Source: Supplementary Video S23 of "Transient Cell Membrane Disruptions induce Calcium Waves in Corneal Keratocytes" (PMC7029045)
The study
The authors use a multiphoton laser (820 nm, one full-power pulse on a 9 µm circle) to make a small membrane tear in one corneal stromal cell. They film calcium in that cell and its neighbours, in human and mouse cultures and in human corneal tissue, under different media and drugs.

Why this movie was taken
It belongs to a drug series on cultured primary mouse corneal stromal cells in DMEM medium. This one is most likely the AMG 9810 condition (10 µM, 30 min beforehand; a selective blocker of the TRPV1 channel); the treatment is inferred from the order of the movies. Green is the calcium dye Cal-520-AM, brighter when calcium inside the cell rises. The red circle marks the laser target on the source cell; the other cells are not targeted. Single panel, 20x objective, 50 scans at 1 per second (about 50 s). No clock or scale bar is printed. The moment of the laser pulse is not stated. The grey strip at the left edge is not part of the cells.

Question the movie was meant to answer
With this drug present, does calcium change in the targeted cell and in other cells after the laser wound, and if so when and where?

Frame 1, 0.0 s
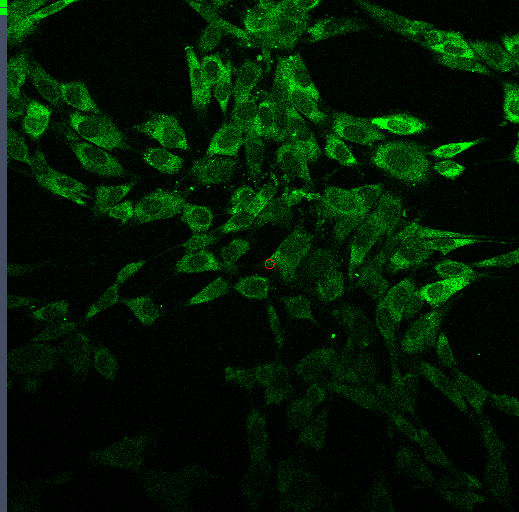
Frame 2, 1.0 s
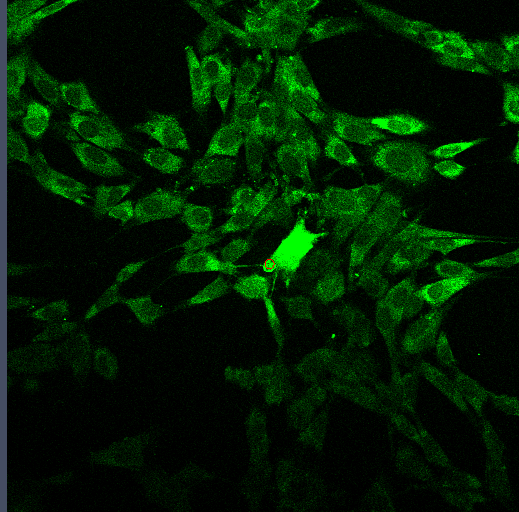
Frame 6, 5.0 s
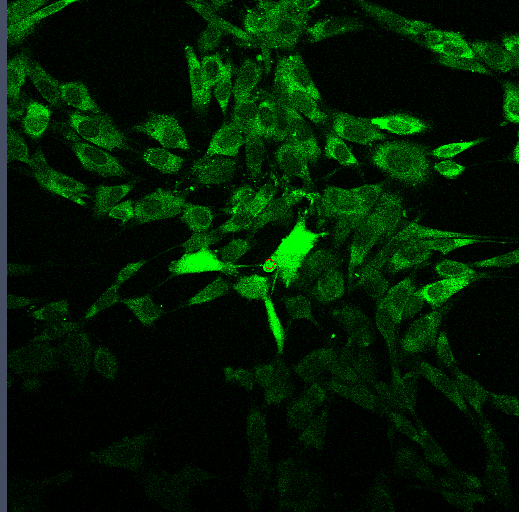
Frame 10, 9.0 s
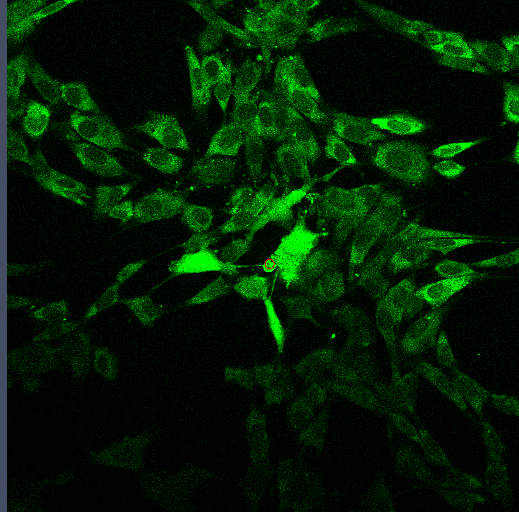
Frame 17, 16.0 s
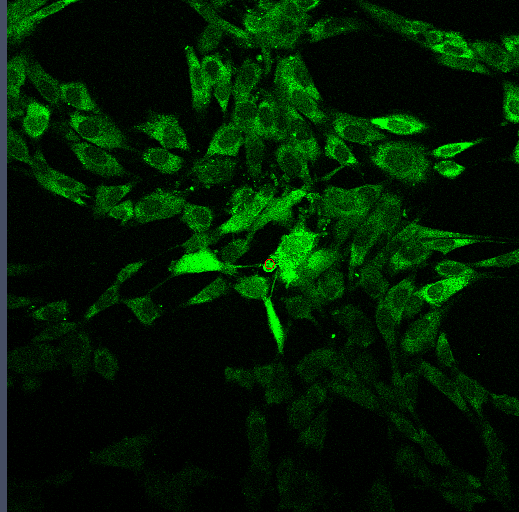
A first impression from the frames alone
Early recruitment follows fine processes that meet at the wound, not distance from it. Seen: by 1-2 s, thin processes from the cell across the gap and the spindle cell converge on the target, and both cells fill from their wound-facing ends to near saturation by 4-5 s. A small oval cell with its body closer to the target than that of the cell across the gap shows only a weak rise. Established: a point source of ATP should favour close cells if receptors are equal. Inference: the pulse may have torn three cells at a shared meeting point, so these 'neighbours' may be co-wounded, or fine contacts may carry the signal selectively. Either reading changes what counts as cell-to-cell spread.

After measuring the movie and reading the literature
Several cells respond in the first frame
In the first image after one laser shot, calcium has already risen in the target cell and in three cells around the spot, two of which fill from the end facing it, but whether those cells were hit directly or signalled to very quickly was not tested.

The cause of the early response is not tested here: no dye uptake, no membrane stain, no pulse away from the contacts, and one frame per second with an unknown pulse time. What follows separates what is seen from what is inferred.

Seen. The laser circle sits at a corner of the target cell beside a gap. By frame 2 the target cell is saturated and three cells near the spot have changed. Of eight neighbours outlined, the oval and spindle cells pass the paper's 50% level in frame 2, the cell across the gap in frame 3, two more in frame 7, and three never. The spindle and the cell across the gap fill from their wound-facing ends, with fronts at 55-62 px in frame 2 and 77-88 px by frame 5. One of the two thin arms reaches the circle and was there before the pulse; the other joins the target cell just outside it.

The first reader was wrong that the oval cell is weak: it more than doubles at once. The claim 'not distance' is only partly upheld. A cell with its edge 26 px away stays below threshold while cells at 35 and 51 px respond, but the three early cells rise in order of their distance, and a round cell 64 px away with no visible link rose briefly in frame 2.

All five other mouse movies opened show a first-frame rise in at least two cell bodies, including one movie each with a gap-junction blocker and apyrase. Clear wound-end-first filling is in two of the five. In one movie a cell with no visible arm rose at once, and two have first-frame patches over 100 px away that may be noise.

Inferred. I favour injury of at least one 'neighbour' at the shared corner, at about 40%. For it: no resolvable delay behind the source, and debris at the arm's wound end. Against it: only one of three early cells has an arm shown to reach the circle, that cell is the slowest, and debris does not increase with time. Fast contact-borne signalling and local ATP remain open.

The paper prints stills from this movie in Fig. 8a without timing, counts any other cell rising by half, and says in Fig. 1 that other cells were not wounded. First-frame calcium as a sign of wider laser damage is known from fly epithelium, and nanotube calcium transfer is known too. This is a caution about counting neighbours, not a new mechanism.

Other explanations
1. Very fast spread through contacts or nanotube-like processes from one wounded cell, about 25%. For: the left process, and published calcium transfer through nanotubes. Against: multicell first-frame rise in the one 18α-GA movie; a 13.5 s delay in the published example; late response of two cells that appear to adjoin the source. Untested: whether the processes are continuous or carry junctions, and whether the block was complete.

2. Local burst of ATP or another soluble factor with unequal sensitivity, about 25%. For: the early three cells rise in order of edge distance; first-frame area falls with distance in all 6 movies overall; the brief rise in an unlinked round cell; a gradient would also fill wound-facing ends first (established knowledge). Against: cells with edges at 26-45 px stay under threshold; the one apyrase movie still shows it, and the paper finds no apyrase effect in mouse cells. Untested: receptor levels.

3. Thin sheets of the source overlapping other cells, or the first-frame brightness difference, about 10%. Against: the gap cell and spindle have their own bodies before the pulse, far gain is 1.03, and the fronts move over frames. In S26 some regions may be sheets of the same cells, so only two bodies are counted there.

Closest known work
Nearest, opened: PMC8476025, pulsed-laser wounds in fly epithelium, where first-frame calcium marks cells torn beyond the spot and then spreads through gap junctions. Same: immediate multicell calcium, then spread. Differs: epithelium, another laser and wound size, damage verified by markers. Left as new here: only the setting, cultured corneal stromal cells with a target at a cell corner, and one distant cell body linked by a thin process; damage is not verified.

PMC3310865 (opened): nanotube calcium transfer in ARPE-19 cells, unconnected cells silent; 13.5 s delay and stimulus away from the tube.

PMC13738708 (short abstract-level record only): single endothelial-cell laser injury; first ring blocked by carbenoxolone, later wave by ATP. This favours gap junctions for a first ring.

PMC5769656 (opened): needle-wounded MDCK cells; neighbour calcium is ATP-mediated store release.

PMC11023258 (passages opened): same method in corneal epithelium; passages returned did not discuss co-wounding.

The microtear paper cited as [15] in PMC8476025 was searched for and not found in the open set.

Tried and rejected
Display or brightness jump as the cause: rejected, far gain 1.03. 'Oval cell weak': rejected, 2.19x in frame 2. 'Both processes meet inside the circle': rejected, 1 of 2. 'Right process visible before the pulse': not shown. 'Not distance': not upheld in the strong form, because the early three rise in order of edge distance and first-frame area falls with distance. 'Progressive fragmentation of the process': not supported, bright-pixel count left of the target does not grow. Contact with the source as sufficient: two cells that appear to adjoin it are late. Diffusion timing: cannot be tested at 1 frame/s with the pulse time unknown.

